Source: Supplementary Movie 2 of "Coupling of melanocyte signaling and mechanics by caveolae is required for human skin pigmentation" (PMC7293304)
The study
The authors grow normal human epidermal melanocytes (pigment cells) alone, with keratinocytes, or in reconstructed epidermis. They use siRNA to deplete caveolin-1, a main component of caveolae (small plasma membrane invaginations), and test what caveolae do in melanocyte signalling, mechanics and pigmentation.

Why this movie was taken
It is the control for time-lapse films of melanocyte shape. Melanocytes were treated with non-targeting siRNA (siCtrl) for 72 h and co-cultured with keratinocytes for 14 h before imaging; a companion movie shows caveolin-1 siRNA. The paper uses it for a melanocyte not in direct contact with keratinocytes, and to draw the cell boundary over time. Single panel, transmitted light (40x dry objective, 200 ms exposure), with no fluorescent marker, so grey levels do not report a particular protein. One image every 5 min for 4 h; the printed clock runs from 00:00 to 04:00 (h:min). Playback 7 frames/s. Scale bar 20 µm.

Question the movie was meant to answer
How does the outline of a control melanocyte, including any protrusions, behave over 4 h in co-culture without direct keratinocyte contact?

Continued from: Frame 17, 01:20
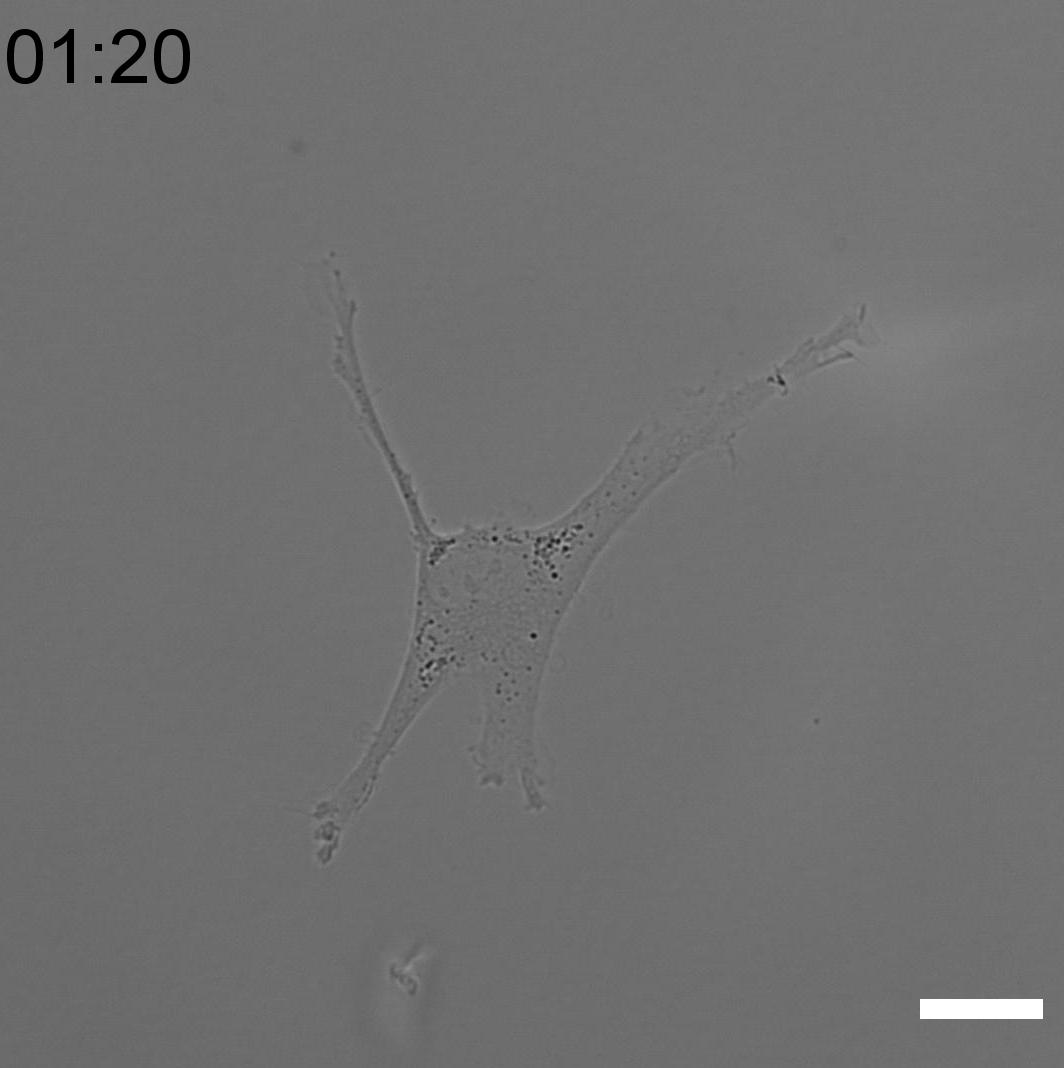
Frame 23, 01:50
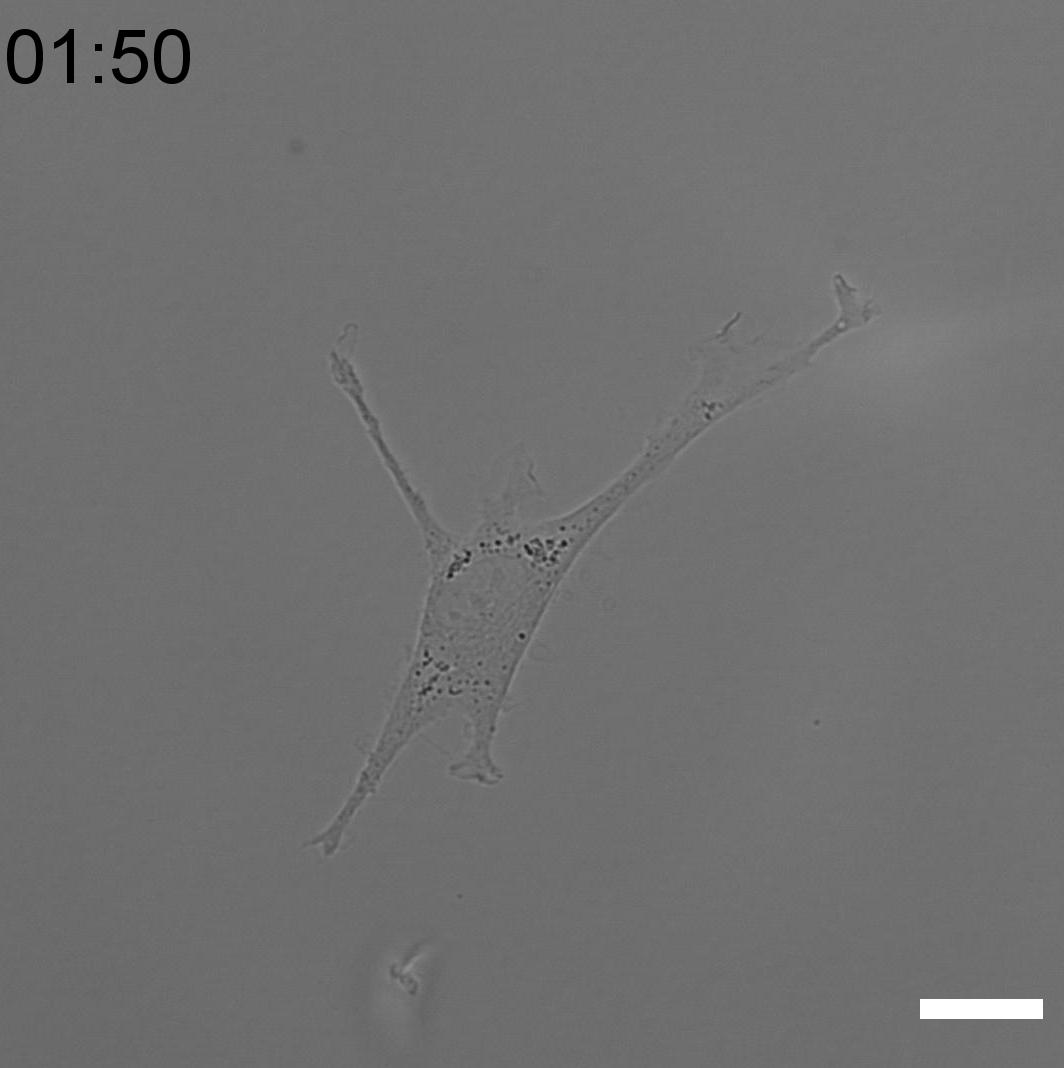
The melanocyte is contracting along its arms while reopening protrusion at the edge that had looked like its rear. The forked arm keeps its reach until 01:30, then recoils about 12 µm by 01:35. It loses only the recently added fine tip and stops where older side spikes had marked an adhesion site, so the distal hold probably failed while the older one survived. The square-ended lower arm merges its two tips by 01:30 and narrows to a thin process, then spreads a small foot at 01:50. The adjoining flank draws in several micrometres, leaving probable retraction fibres, whereas the neighbouring arm's crumpled knob smooths out without retracting further.

From 01:25, a thin, curling lamella rises between the upper arms and reaches about 12 µm, changing shape at each step like a ruffle. The long arm slims between the body and the distal granules, but from 01:30 a side process grows near those granules and spreads into a lamella by 01:45, while the arm's tip stays anchored. A round bright vesicle appears behind the ruffling tip at 01:40, possibly a macropinosome. The distal granules travel about 12 µm inward, reversing their outward movement, through transport or flow.

The nucleus still advances toward the lower end, but by only about 3 µm, two-thirds of it before 01:35. The directional movement is therefore dying away, and front and rear are not fixed.

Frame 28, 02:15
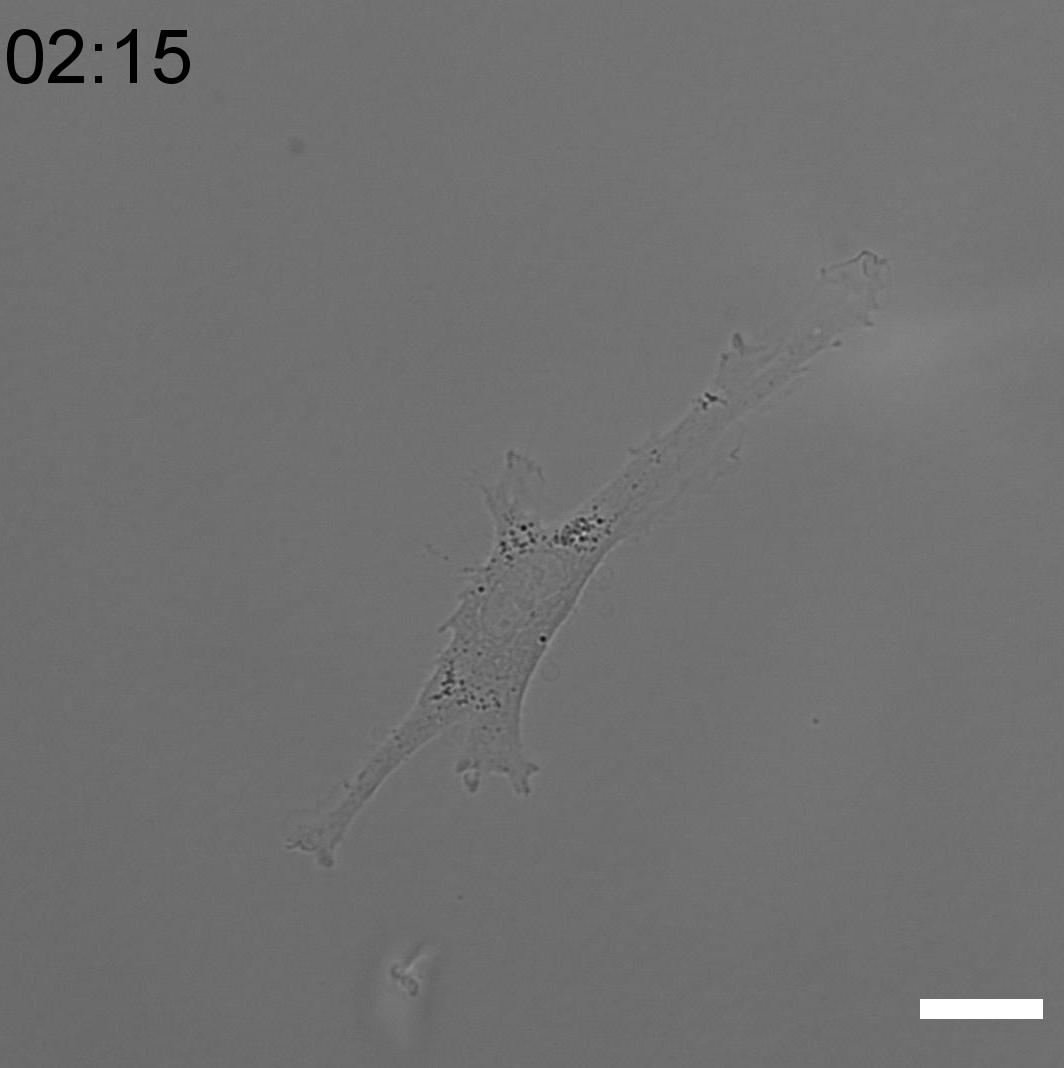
The melanocyte loses its forked arm almost completely, then rebuilds protrusions elsewhere. At 01:50 the arm still spans about 35 µm; by 01:55 it has collapsed into a rounded knob at the body, at least 7 µm/min. The loop of thin membrane at its tip does not recoil: it stays at the old tip, tied to the cell by a fine thread. So the shaft let go under tension, while the outermost attachment held longer and drew the membrane into a retraction fibre. The loop begins to slip at 02:00 and stretches along the thread by 02:05. At 02:10 a swelling sits on the thread some 15 µm from the body, and by 02:15 swelling and most of the thread are gone, so the cell probably reels this membrane in too. The knob merges into the body by 02:00, leaving two small dark beads just outside the arm's former base.

The long arm then broadens strongly, first near its tip by 02:00, where its side lamella was already spreading before the collapse, and from 02:05 closer to the body. Its fan reopens and advances by more than 5 µm. Lower tension may favour such spreading, but the earlier start argues against the collapse as sole trigger. The curling lamella between the upper arms settles into a stubby arm, with granules at its base. The longer lower arm thins until 02:00, then re-spreads its tip, while the shorter one widens.

The nucleus drifts several micrometres toward the long arm, consistent with losing the opposing pull.

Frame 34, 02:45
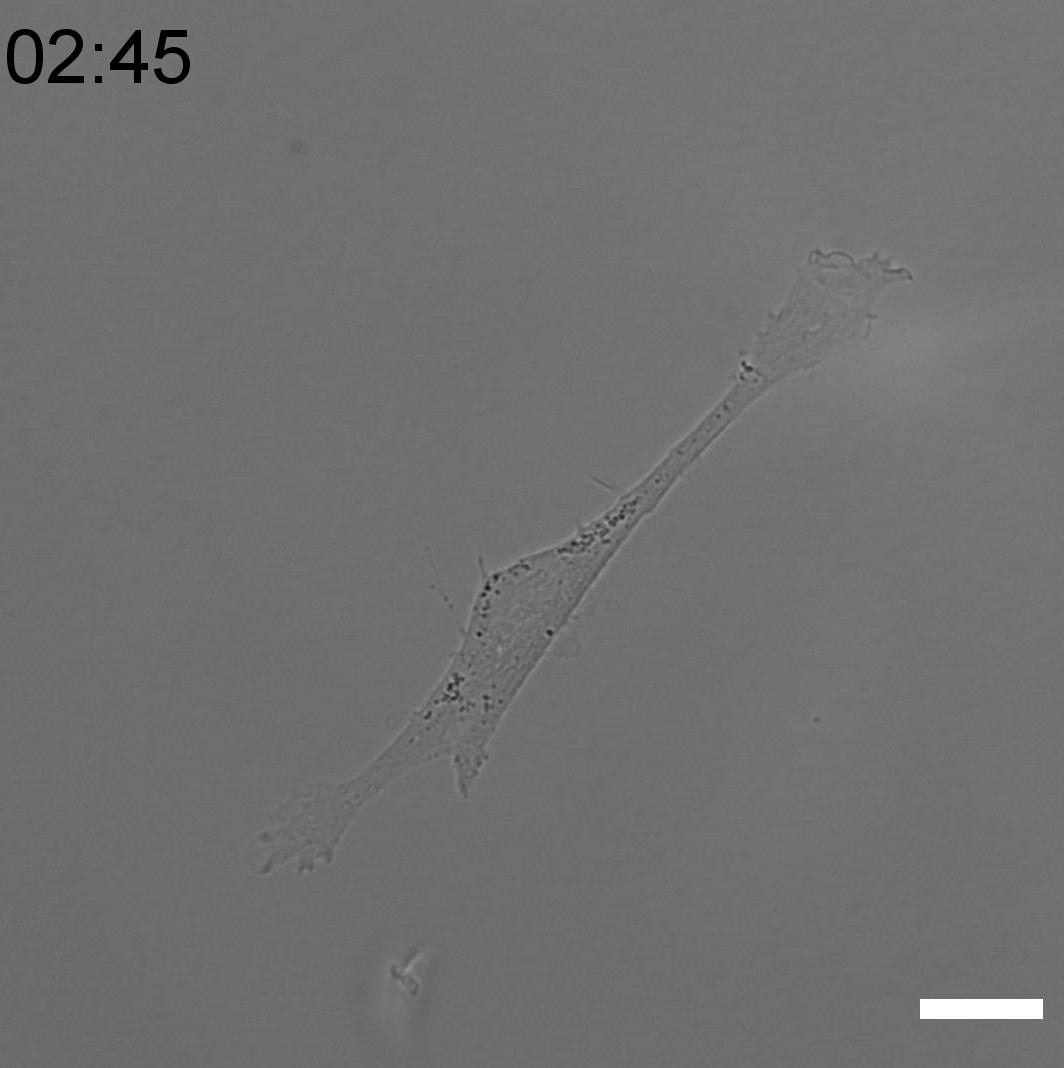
The melanocyte is becoming nearly bipolar, withdrawing side protrusions while spreading both ends of its long axis. The stubby arm between the upper arms is lost in two pulls: it shortens about 8 µm between 02:25 and 02:30, holds until 02:35, then loses another 7 µm or so and is absorbed by 02:40, leaving a small spike at the body corner. Stepwise loss with a pause fits contraction against adhesions that give way one after another, on a smaller scale than the forked arm's collapse. The shorter lower arm also loses one of its two tips by 02:35, leaving a narrow point.

The proximal long arm slims to roughly 5 µm by 02:45, while its end opens into a broad, ruffled fan. The longer lower arm likewise spreads a terminal lamella, advancing about 6 µm. Actin assembly is therefore probably concentrated at the two poles, with cortical contraction between them; the cell lengthens by several micrometres overall.

Granules from the lost arm line up along the taut body edge, and a distal cluster moves about 8 µm outward, through transport or flow. The nucleus barely shifts, so opposing protrusion elongates the cell without clear migration. Beside the forked arm's former base, the two beads become a row along a fine thread whose outer end stays fixed while its inner end follows the body, as expected of a retraction fibre.

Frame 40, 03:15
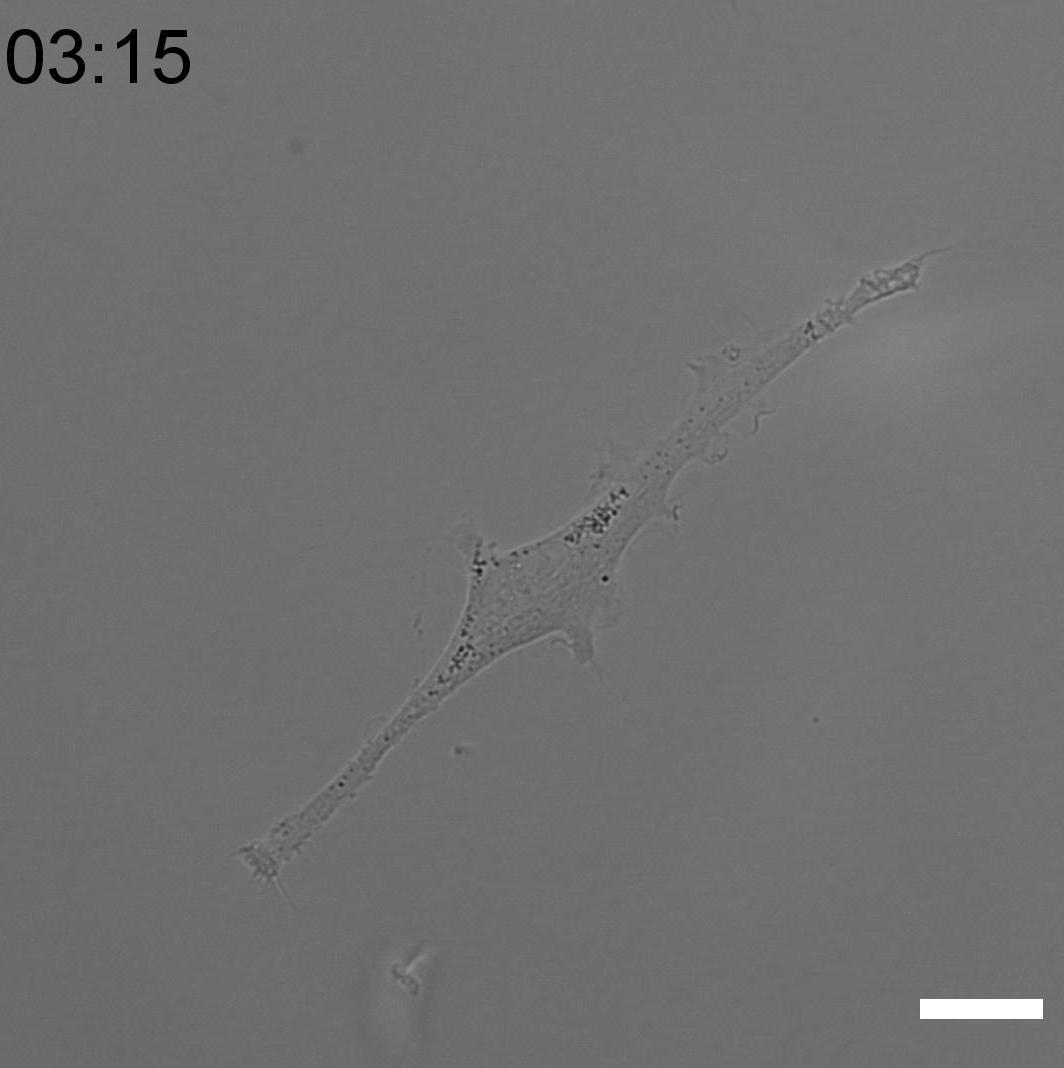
The melanocyte reverses its bipolar arrangement, with spreading shifting from the two poles to its flanks. The shorter lower arm recoils about 12 µm by 02:50, another probable adhesion release, and its remnant merges into the body by about 03:00. Meanwhile a thin process emerges farther up the same flank, lengthens by 02:55, then shortens and thickens into a stubby arm by 03:05, so one side protrusion replaces another.

The long arm's fan folds into a narrow, ruffled tip by 03:00, and the lower lamella shrinks to a spiky foot. Both ends keep their reach, consistent with contraction between persistent adhesions. New lamellae sprout along the long arm from 02:55 and it widens again. A small lamella also opens at the corner left by the stubby arm absorbed earlier, where a spike had remained, and granules enter it; protrusion can thus restart where an arm was just lost.

The nucleus shifts several micrometres toward the long arm as the lower body narrows, suggesting the body is being repositioned between anchored poles. The distal granule cluster moves over 10 µm outward, mostly by 02:55, through transport or flow.

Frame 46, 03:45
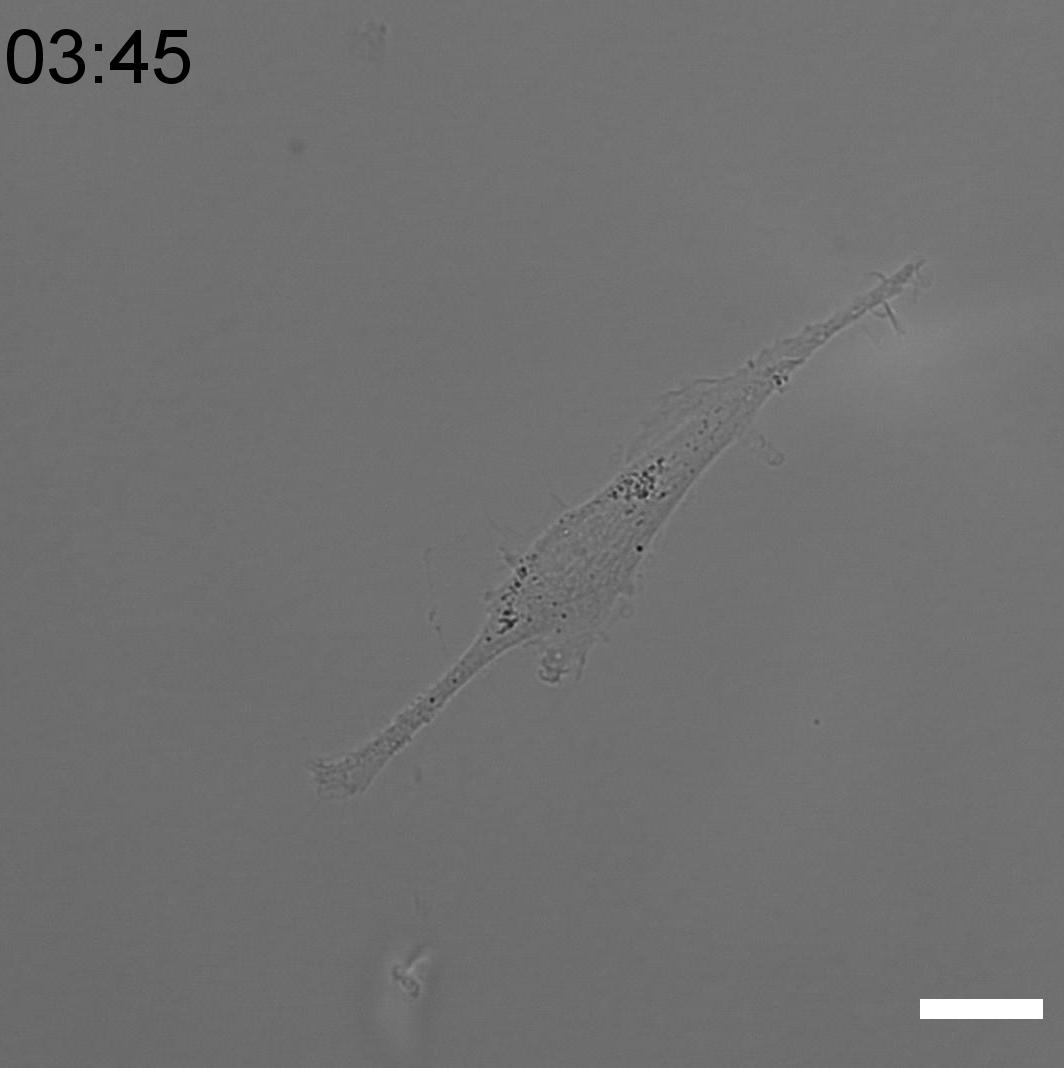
The melanocyte gives up its hold at the lower pole and draws its body toward the long arm, reversing its early drift. The lower arm's tip stays put until 03:20, then pulls in about 7–8 µm in each of the next two steps. By 03:25 it has rounded into a knob trailing a thread, probably a retraction fibre. This suggests the pole was holding tension until its adhesions failed. The retreat slows by 03:35 and the tip spreads a new foot, so re-adhesion probably stops the loss.

The body and its granules advance roughly 7–10 µm, mostly as the lower tip releases, consistent with contraction against the still-anchored long-arm tip. The small lamella at the former stubby-arm corner collapses by 03:30 and is absorbed by 03:35, giving the cell a spindle outline about 15 µm shorter.

Protrusion continues alongside: the long arm broadens through a lamella on its upper flank, and the stubby opposite arm opens into a ruffled lamella. The distal granule cluster returns about 10 µm inward, showing again that its movement is bidirectional.

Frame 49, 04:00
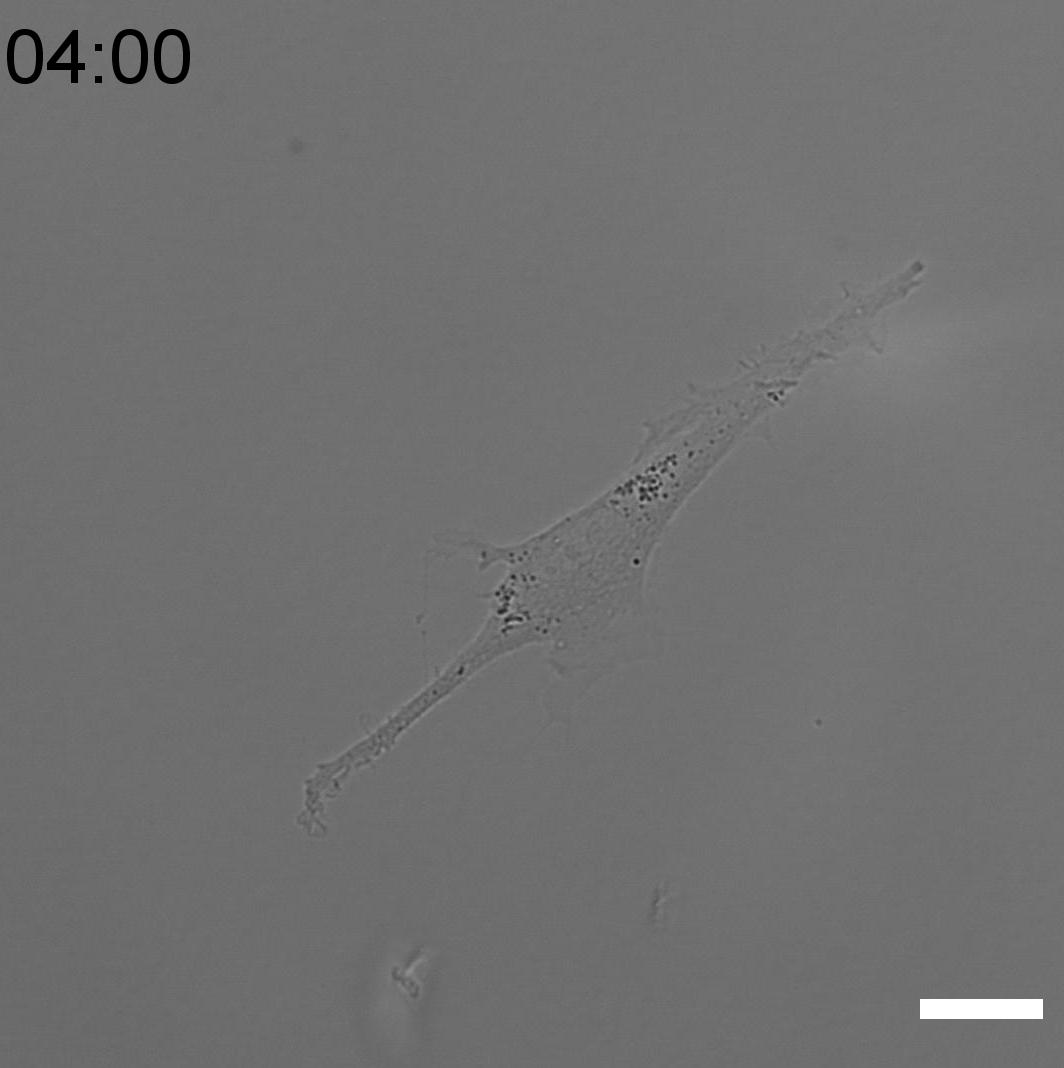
The melanocyte stops drawing its body toward the long arm and rebuilds protrusions along most of its outline. The lower foot holds, supporting the earlier guess of re-adhesion, then narrows to a ruffled tip that advances about 5 µm, mostly after 03:55. The curled lamella on the lower flank flattens by 03:55 and extends several micrometres as a thin sheet, as expected if new adhesions stabilise a ruffle. On the opposite flank, a process appears by 03:55, then thickens at its base, where granules enter, so the spindle becomes multipolar again. Its fine tip reaches the outer end of the beaded thread still lying beside the cell. The distal long arm more than doubles in width through lamellae on both sides, while its tip stays anchored; the nuclear region barely moves.

Over 4 h, this control cell retains its long arm and keeps one lower arm that twice recoils and re-spreads, while making and losing shorter side arms, without settling on one direction. It thus remodels vigorously without keratinocyte contact; caveolae's role cannot be judged from this cell alone.

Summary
This melanocyte remodels its outline through local competition between protrusion, adhesion and contraction. Probably, actin assembly spreads lamellae, adhesions hold arm tips, and actomyosin tension thins arms until weak attachments release; none of these molecules is labelled.

The multipolar cell first withdraws a lower process by 00:10, then spreads new lamella there, which splits into two arms. Its nucleus shifts about 16 µm, mainly toward that end, by 01:20, fastest before 00:55, then nearly stalls by 01:50. One lower arm recoils at 01:20. The forked arm elongates and thins, partly recoils by 01:35 and collapses at 01:50–01:55, leaving its tip membrane behind on a thread for another 10–15 min. Side protrusions withdraw in steps, leaving a nearly bipolar cell with a lamella at each pole by 02:45. The lower pole loses its grip between 03:20 and 03:30, and the body moves toward the long arm. By 04:00 the lower foot has re-adhered and flank lamellae have reappeared. The long arm persists throughout, repeatedly slimming and widening, while granules move both ways within it.

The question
The control outline is highly dynamic: protrusions form, split, thin and retract within tens of minutes, sometimes collapsing within one 5 min interval. One long arm survives all 4 h, its tip advancing roughly 15 µm overall; one lower arm, formed from about 00:20, also lasts but twice recoils and re-spreads. Shorter side arms are lost. The cell passes from multipolar (00:00, 01:20) to nearly bipolar (02:45) and partly back (04:00). Losses at 01:50–01:55 and 03:20–03:30 show the abrupt events.

The movie answers the descriptive question clearly for this one cell, although thin lamellae have faint edges. A second control melanocyte, filmed touching keratinocytes (Supplementary Movie 4), also pulls in a very long arm within about 10 min and leaves a thread, so abrupt loss is not peculiar to this cell. The single caveolin-1 siRNA cell of the companion movie keeps two polar arms and grows mainly one short side arm, but one cell per condition cannot show what caveolin-1 does. Soluble or vesicle-borne keratinocyte signals also remain untested; these need more cells and melanocyte-only controls.

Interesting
First, the long arm widens near the body and its fan reopens after the forked arm collapses (01:55–02:15), as if arms compete through shared tension or membrane. However, a side lamella was already spreading near its end by 01:45, so the collapse cannot be the only trigger. Confidence is low, as this is one sequence. Laser-severing one arm while imaging a tension probe and caveolae would test it.

Second, granule clusters travel about 10 µm outward and inward in the long arm, sometimes while its tip stays put (01:25–01:50, 02:45–03:45). Bidirectional movement is clear; its cause and melanosome identity are not. In mouse melanocytes inward transport needs microtubules and outward transport myosin-Va on dynamic actin [PMC4131108]. Label melanosomes and microtubules, then inhibit dynein, kinesin or myosin-Va separately.

Third, a beaded thread lies beside the forked arm's former base from about 02:00 to 04:00. Its outer end stays fixed while its inner end follows the cell, and most beads shift from about 3 to 12 µm from the fixed end by 03:15. This behaviour makes a retraction fibre still tied to the cell likely, and loose debris unlikely. The beads might be migrasome precursors, since local swellings form on retraction fibres before tetraspanin-4 stabilises them [PMC9950420], or trapped pigment; confidence in their identity is low. By 04:00 a new process reaches the thread. Membrane and tetraspanin-4 labelling with electron microscopy could identify the beads, and adding keratinocytes could test uptake.

